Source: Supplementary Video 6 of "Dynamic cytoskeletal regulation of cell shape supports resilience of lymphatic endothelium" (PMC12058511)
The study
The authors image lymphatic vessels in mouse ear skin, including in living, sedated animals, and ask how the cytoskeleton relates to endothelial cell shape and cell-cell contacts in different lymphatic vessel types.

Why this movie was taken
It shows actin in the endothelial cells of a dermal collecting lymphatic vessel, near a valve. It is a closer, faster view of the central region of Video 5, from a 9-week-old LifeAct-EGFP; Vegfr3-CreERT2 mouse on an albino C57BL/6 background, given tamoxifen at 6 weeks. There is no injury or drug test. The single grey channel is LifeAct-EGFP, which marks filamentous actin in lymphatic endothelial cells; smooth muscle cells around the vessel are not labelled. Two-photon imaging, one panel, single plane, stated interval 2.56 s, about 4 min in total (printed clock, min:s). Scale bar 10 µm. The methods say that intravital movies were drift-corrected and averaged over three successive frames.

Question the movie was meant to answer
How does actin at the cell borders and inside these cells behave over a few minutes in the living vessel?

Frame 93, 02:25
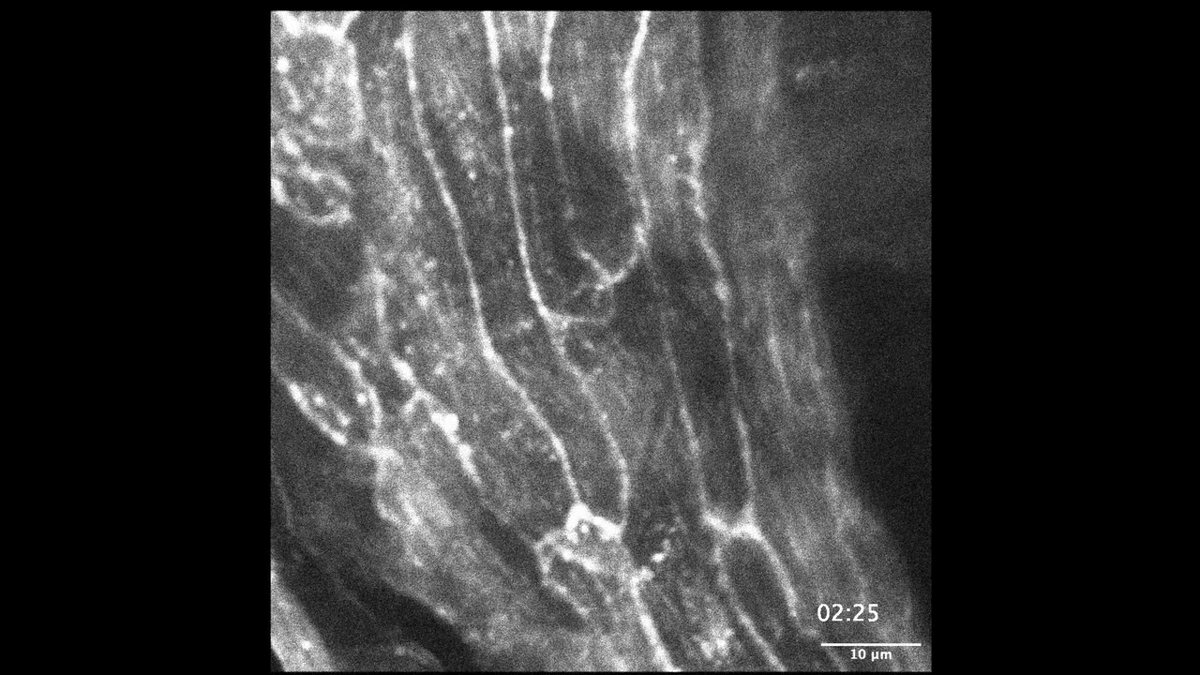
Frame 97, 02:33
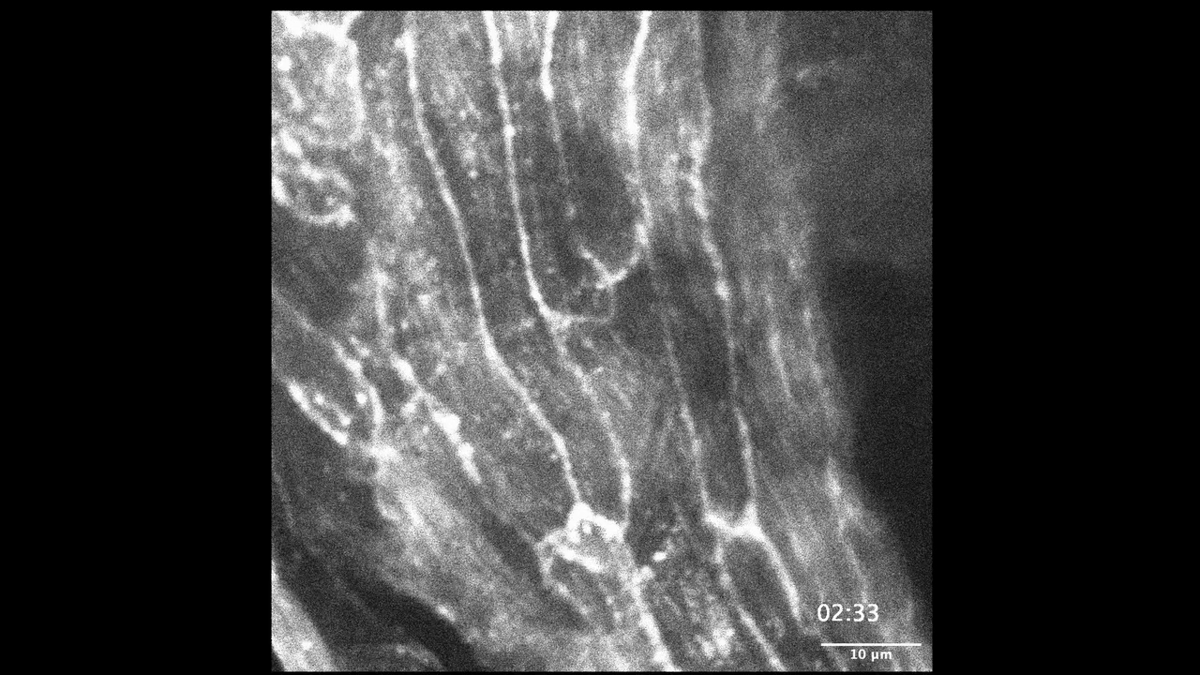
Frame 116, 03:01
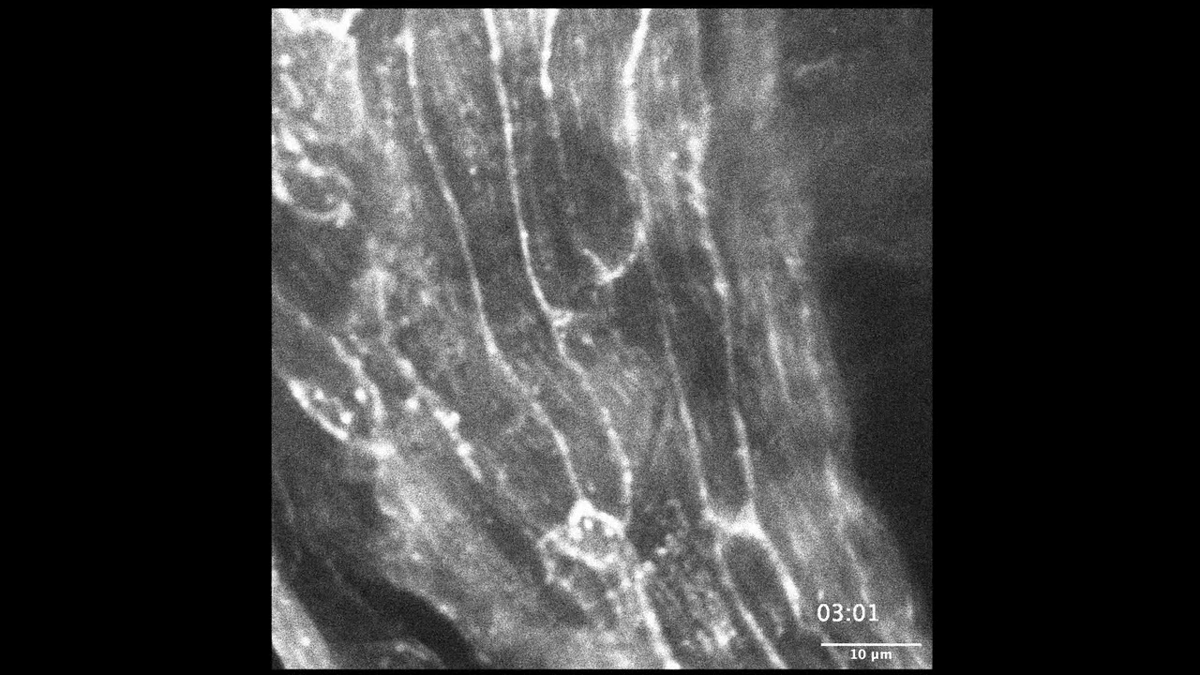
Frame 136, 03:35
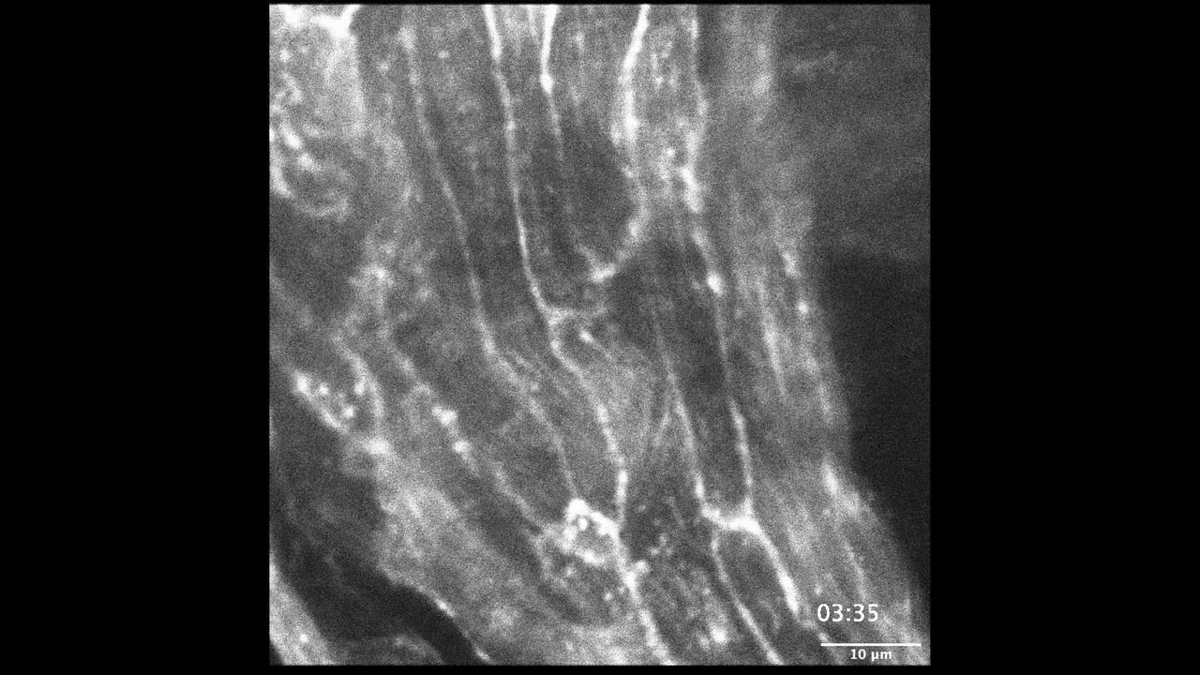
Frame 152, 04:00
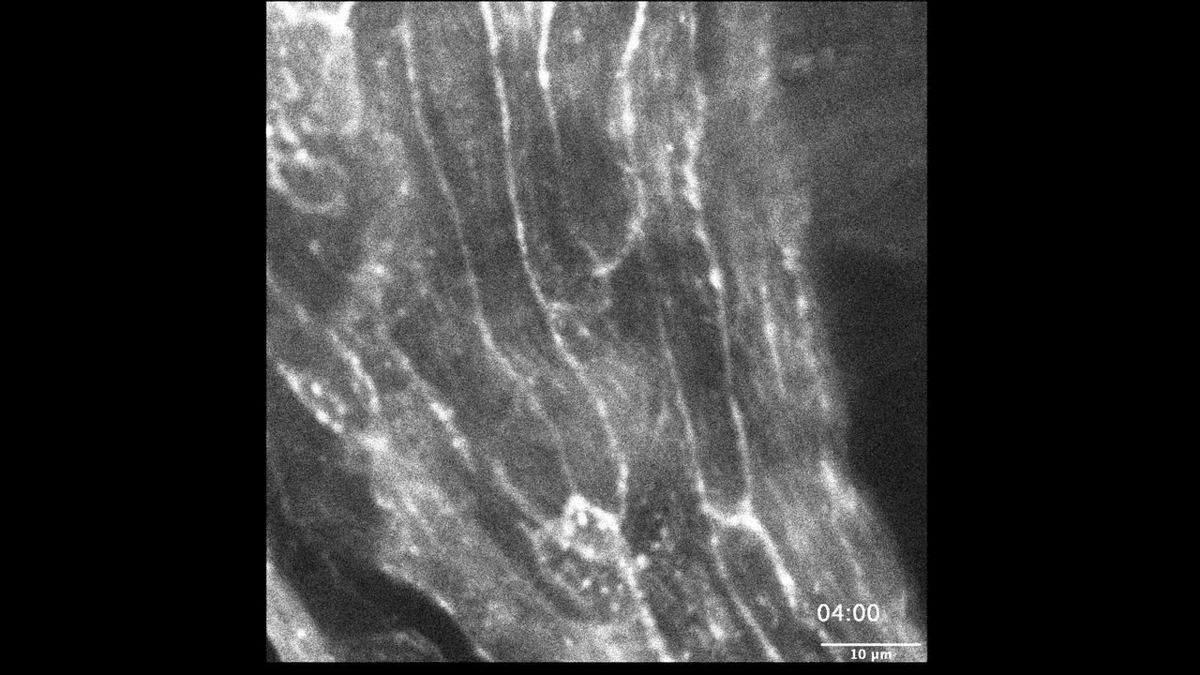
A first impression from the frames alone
The cell end loses its continuous F-actin outline, leaving a gap of a few micrometres for tens of seconds. Seen: the cell upstream has a U-shaped outline made by one long border and the curved arm, and the strut and pocket are what bridge the two. From about 02:49, both fade, and at 02:59-03:24 no clear continuous actin line joins the arm to the corner, although both flanking structures remain visible. Inference: the 'strut' may be the cell's end junction itself and not an accessory bridge, so its cycling would mean that a collector end contact intermittently lacks a resolvable actin belt. A continuous zipper-like junction is expected in collectors. It may simply dip below the plane, because focus changes at this time.

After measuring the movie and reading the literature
Actin outline at one cell end dims, unbroken
In a living mouse collecting lymphatic vessel, the thin actin line at one of three cell ends examined fades to about half its earlier contrast or less over two minutes, but averaging frames shows a faint unbroken line, so the apparent gap of a few micrometres is not there.

What cannot be tested comes first: there is no junction marker, no tracer and no z-stack, so junction identity, leak and the share of focus in the dimming remain open. The evidence is one contact in one animal.

The first reader saw a collecting lymphatic endothelial cell lose the actin line closing its downstream end at about 02:49-03:24. The fade is real; the gap of a few micrometres is not.

The cell's U-shaped outline has a long border on the left, a curved arm ending in a Y on the right, and between them an L-shaped line. No other line closes the U, so the L is probably the end border. Early on it also carries a pocket of branched actin.

From frames 61-92 to 120-130 the strut's contrast falls from 0.375 to 0.17-0.18. The vertical limb falls from 0.69 (31-60) to 0.19-0.21 (110-119), then partly recovers; it began fading near frame 45-50. The long border hardly changes. Of three end contacts measured, only this one loses more than half its signal; the others lose at most about a fifth.

In four of four windows covering frames 110-130, averaging shows a line. All 13 segments exceed the brighter flank, the weakest exceeds anything at 25 line-free sites, and planted gaps of about 2 µm are detected. Against this, the margin near the arm tip is only 0.03-0.04 at worst, a path search touches background in frames 110-114, and 3-7% of uncleared random sites matched in two windows. Gaps under 1 µm or a few seconds long are not excluded.

Focus may contribute: the scene changes modestly at frame 109 and sharply at 131-136.

Video 5 shows the same contact in z-projection. It reorganises, and the link drops to background for minutes before weakly returning. But the continuous Video 6 line also drops to background once downsampled to Video 5 sampling, so Video 5 cannot tell absence from dimness. The order of the recordings is unknown.

The paper states continuous, stable cortical actin rims in collectors; its figures give no time series of end contacts. Continuity holds here; stability is imperfect at this contact. Its Extended Data Fig. 6 shows cortical actin loss with VE-cadherin unaltered after Cdc42 deletion, so weak actin alone would not imply an open junction. Micrometre-scale junctional actin remodelling over minutes is known in cultured and zebrafish blood endothelium. What remains new is modest: one collector end contact whose actin thins locally, cause untested.

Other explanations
1. True loss of F-actin over a few micrometres (about 5% in Video 6). For: single frames look open; in Video 5 the arm-strut link falls from 0.13-0.25 to between -0.06 and -0.12 at about 370-650 s. Against: planted-gap test; Video 6 frames 110-130 downsampled to Video 5 sampling also read -0.12 to -0.13 although full resolution shows a line.
2. Slight change of plane as main cause of the dimming (about 35%; compatible with the best explanation). For: scene change at frame 109; a right-hand border brightens while this line dims. Against: fading began at frame 45-50 while the long border gained contrast. Needs a z-stack; cannot be run.
3. Bleaching or display scaling alone (<5%): other lines do not follow.
4. Accessory bridge, true end border elsewhere (about 10%). For: branches, pocket and dots early on. Against: no other line closes the U. Needs a junction marker.
5. A branched-actin protrusion (junction-associated lamellipodium) withdrawing and leaving a thin line (about 20%; compatible). For: the pocket disappears first. Untested: no membrane or VE-cadherin label.

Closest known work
Nearest: PMC12058511 (source, opened): same movies and contact; reports continuous, stable rims. Left as new: a local, minutes-long dimming at 1 of 3 end contacts. Its Extended Data Fig. 6 also shows that cortical actin can be lost with VE-cadherin junctions unaltered, so weak actin need not mean an open junction.
PMC7815704 (opened, passages): junction-associated intermittent lamellipodia, 1-5 µm. Same size and local actin; differs in cultured blood endothelium with VE-cadherin data.
PMC6119192 (opened, passages): junction-based lamellipodia in zebrafish vessels, F-actin and VE-cadherin oscillating, median 6 min, along the vessel axis. Differs: developing blood vessels.
PMC7478896 (opened, passages): discontinuous junctions not observed in wild-type mesenteric collectors; they appear after Efnb2 loss. Fixed tissue.
PMC13137838 (opened, passages): junctional actin recruitment and dissolution in HUVEC cultures.
PMC10751244, PMC12454053: search abstracts only.

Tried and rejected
Fixed line profiles after frame 130: the line drifted off them, so the apparent zero near frame 140 is a tracking failure. Least-cost nulls crossed real lines, as may the random sites of; replaced by line-free sites and planted gaps. First Video 5 matches failed or returned nothing; the restricted search matched at r = 0.55. Video 5 as proof of a gap: rejected after downsampling. Misplaced control borders in a check ignored. A third, faint line left of the corner was already broken early (weakest run -0.11 to 0.00), so it cannot serve as a control.

